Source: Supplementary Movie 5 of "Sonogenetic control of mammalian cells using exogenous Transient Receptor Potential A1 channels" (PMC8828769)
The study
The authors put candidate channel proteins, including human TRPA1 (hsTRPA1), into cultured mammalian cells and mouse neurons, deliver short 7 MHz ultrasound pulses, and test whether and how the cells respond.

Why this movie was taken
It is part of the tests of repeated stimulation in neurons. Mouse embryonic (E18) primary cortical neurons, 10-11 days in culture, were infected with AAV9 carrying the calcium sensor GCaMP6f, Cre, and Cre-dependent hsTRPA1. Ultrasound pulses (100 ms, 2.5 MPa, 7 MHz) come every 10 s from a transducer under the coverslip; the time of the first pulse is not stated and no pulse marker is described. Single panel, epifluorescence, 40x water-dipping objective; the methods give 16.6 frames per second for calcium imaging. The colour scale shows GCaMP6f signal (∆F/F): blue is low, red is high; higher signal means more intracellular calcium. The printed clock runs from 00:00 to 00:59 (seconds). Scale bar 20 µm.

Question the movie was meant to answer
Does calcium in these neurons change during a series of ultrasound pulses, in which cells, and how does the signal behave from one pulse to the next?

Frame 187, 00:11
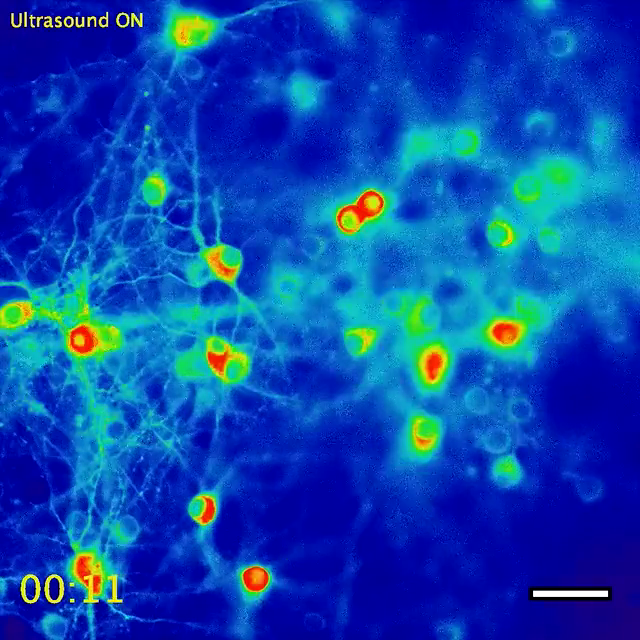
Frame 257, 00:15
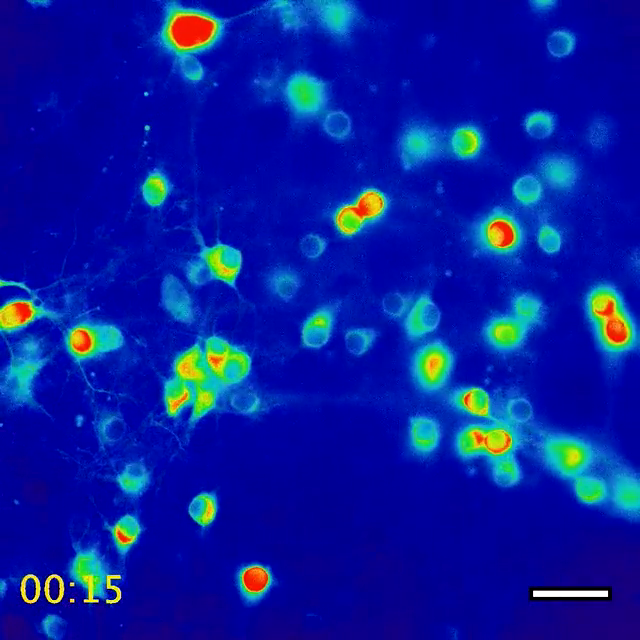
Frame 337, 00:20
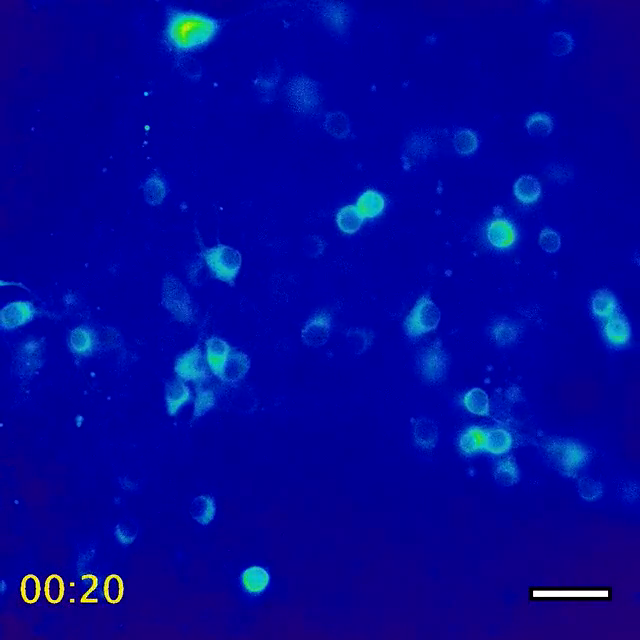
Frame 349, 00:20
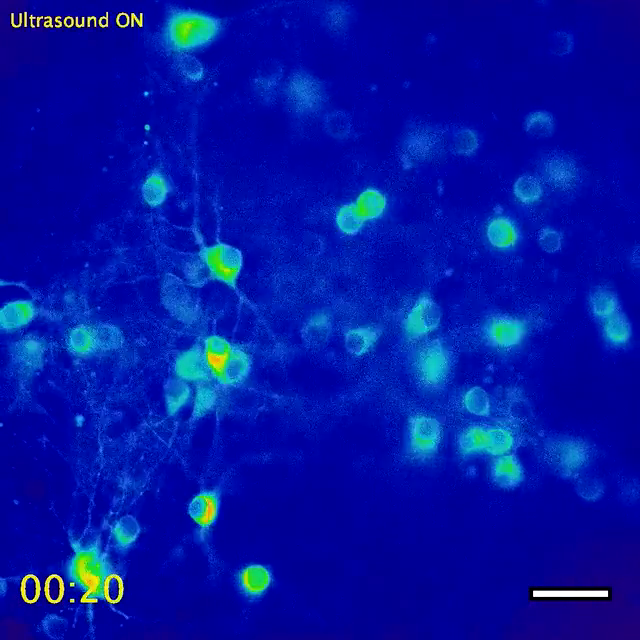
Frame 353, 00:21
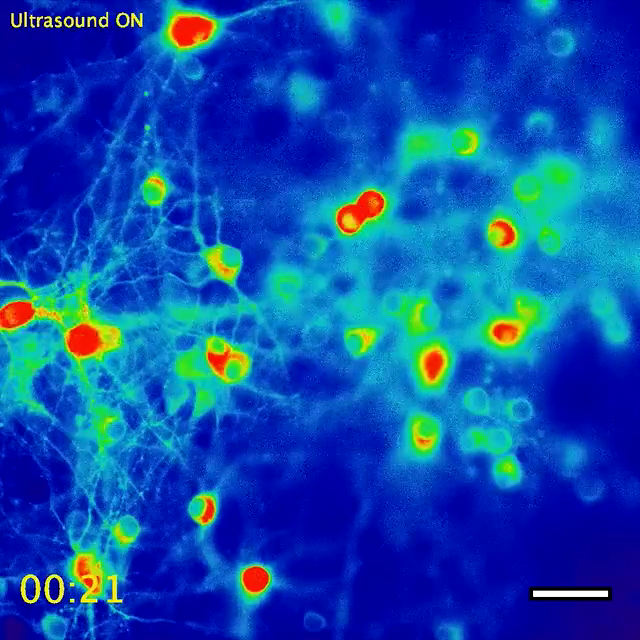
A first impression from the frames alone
The late group seems to keep a fixed delay from the burst even when burst timing wanders. Frames 187, 353, 517, 691 and 867 show roughly the same burst stage. Sorting the later frames by their distance from these stages gives one consistent sequence. The teardrop soma is low at 13 frames after (200), intermediate at 17 to 18 (884 and 371), and at or near the scale's limit at 22 to 25 (713 and 542), whichever pulse it is. The pair also goes from partly filled at 13 to nearly full at 17 to 18. A delay of about a second locked to the burst is what relay predicts. Slow gating should instead lock to the pulse. Stage matching is by eye, and burst and pulse times may shift together.

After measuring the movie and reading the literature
Late neurons shift with the burst, not fixed
In one culture hit by five ultrasound pulses, 10 of 12 late-lighting neurons varied less in time against the network-wide burst than against the pulse itself, but their delay was about a quarter of a second longer on the first pulse, so it is not fixed, and the cause was not tested.

What is untested comes first: no synaptic block, no hardware trigger trace and only five pulses, so this movie cannot show what carries the delay. And the delay is not fixed.

Do slow neurons answer the ultrasound or their neighbours? Each pulse leaves a one-frame focus jump, a clock independent of the printed label. Against it, the main burst reaches half-rise 0.64 to 0.98 s later, so its timing wanders.

I counted all 49 regions rather than chosen examples. Thirty-two vary less against the burst than against the pulse; seventeen do not. Of the eight earliest regions, seven are not tighter to the burst; two of them, 29 and 46, are strikingly steady against the pulse. Of the twelve latest, ten are tighter to the burst, eleven once local haze is removed. Eight of those twelve form a lower-right patch with the teardrop and the pair; four lie elsewhere.

The evidence has limits. After pulse 1 the late group lags the burst by 12 frames, afterwards by 7 to 9. Over all five pulses its SD drops only from 3.0 to 2.0 frames; the impressive drop, 2.7 to 0.8, requires leaving out pulse 1. Permutation ranks the true pairing 10th of 120. From pulse 2 to 3 burst and late group move in opposite directions. The reader's by-eye brightness sequence is loose: at burst +13 the teardrop ranges from 0.33 to 0.78.

The steady early cells argue against general fatigue, and the late cells' wandering argues against a constant slow gate. Network recruitment is therefore my best reading, by inference. A single synaptic relay is unlikely because half a second across tens of micrometres is too slow; slow build-up in a second group, shared drift or a diffusible signal remain open.

Movie 3 also shows early cells and a field-wide burst, but no late patch, and activity had already risen about a second before its pulse. Control Movie 4 has no field-wide burst; its one clear responder also fired before ultrasound.

The paper pools latencies out to 1.7 s (Fig. S8f) and shows TTX reducing amplitude (Fig. S7e), without separating pulse-timed from burst-timed cells in what I read. Nearest known work is the two-stage response of electrically stimulated cultures (PMC5567348). Another ultrasound study saw little effect of synaptic blockers. What remains new is the trial-to-trial pulse-versus-burst comparison in one hsTRPA1 field: a new case of a known kind.

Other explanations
1) Slow gating timed from the pulse. Predicts steady pulse latency. Against: 10/12 late regions vary more against the pulse; early cells 29 and 46 are steady. For: cells 3 and 40 raw; slow gating whose speed itself varies is not excluded. 10%.
2) Shared drift (fatigue, dose or excitability delays burst and late cells together without one causing the other). For: burst latency rises monotonically over pulses 2-5; only five pulses. Against: cells 29 and 46 do not drift; pulse 3 late cells are earlier than pulse 2. 20%.
3) Slow non-synaptic spread started by the burst (glutamate, ATP, calcium wave). For: long delay over short distance. Against: order in the patch is not a clean distance order. Also burst-timed, so timing cannot exclude it. 20%.
4) Scattered burst light read as cell signal. For: raw 30% level only 7/10. Against: haze subtraction gives 11/12. 5%.
5) Display clipping or label error. Against: several timing measures agree; focus jump used as clock. Under 5%.
Rivals 2 and 3 overlap with the best reading, so figures do not sum to 100.

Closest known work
Nearest: PMC5567348 (opened, passages): electrically stimulated cortical cultures give an early direct component, then a delayed network burst with repeatable recruitment order. Same: two-stage response and ordered recruitment. Differs: electrodes, early/late boundary 10-50 ms. Left as new: the same pattern with hsTRPA1 and ultrasound, trial-to-trial comparison of pulse and burst timing, and a late group about half a second after the burst, in one field.
PMC4154651 (opened, passages): clusters fire in delayed sequences within spontaneous bursts; delays longer in young cultures. Differs: no stimulus, aggregated clusters.
PMC8789820 (opened, passages): ultrasound on cortical neurons; AP5/CNQX do not significantly change the response, a small effect not ruled out. Differs: no hsTRPA1, other ultrasound settings. Counts against assuming synapses.
PMC3704672 (search result only): leader neurons in evoked activity.
PMC8828769: source, opened.

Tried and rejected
Fixed delay over all five pulses (pulse 1 breaks it). My earlier sample of six burst cells (6/6) was chosen after seeing timing; replaced by the full count of 49. "Only a few cells are pulse-timed" withdrawn: 17/49 raw are not tighter to the burst. "All late cells in one patch" withdrawn: 8 of 12. Clean travelling front (order not monotonic with position). Printed label as clock (late on pulses 4-5). Map-to-map correlation dropped for outlier pixels. 15% onset unstable for many cells; used only for 41 and 34. Movie 3 as a repeat of the late patch (absent).

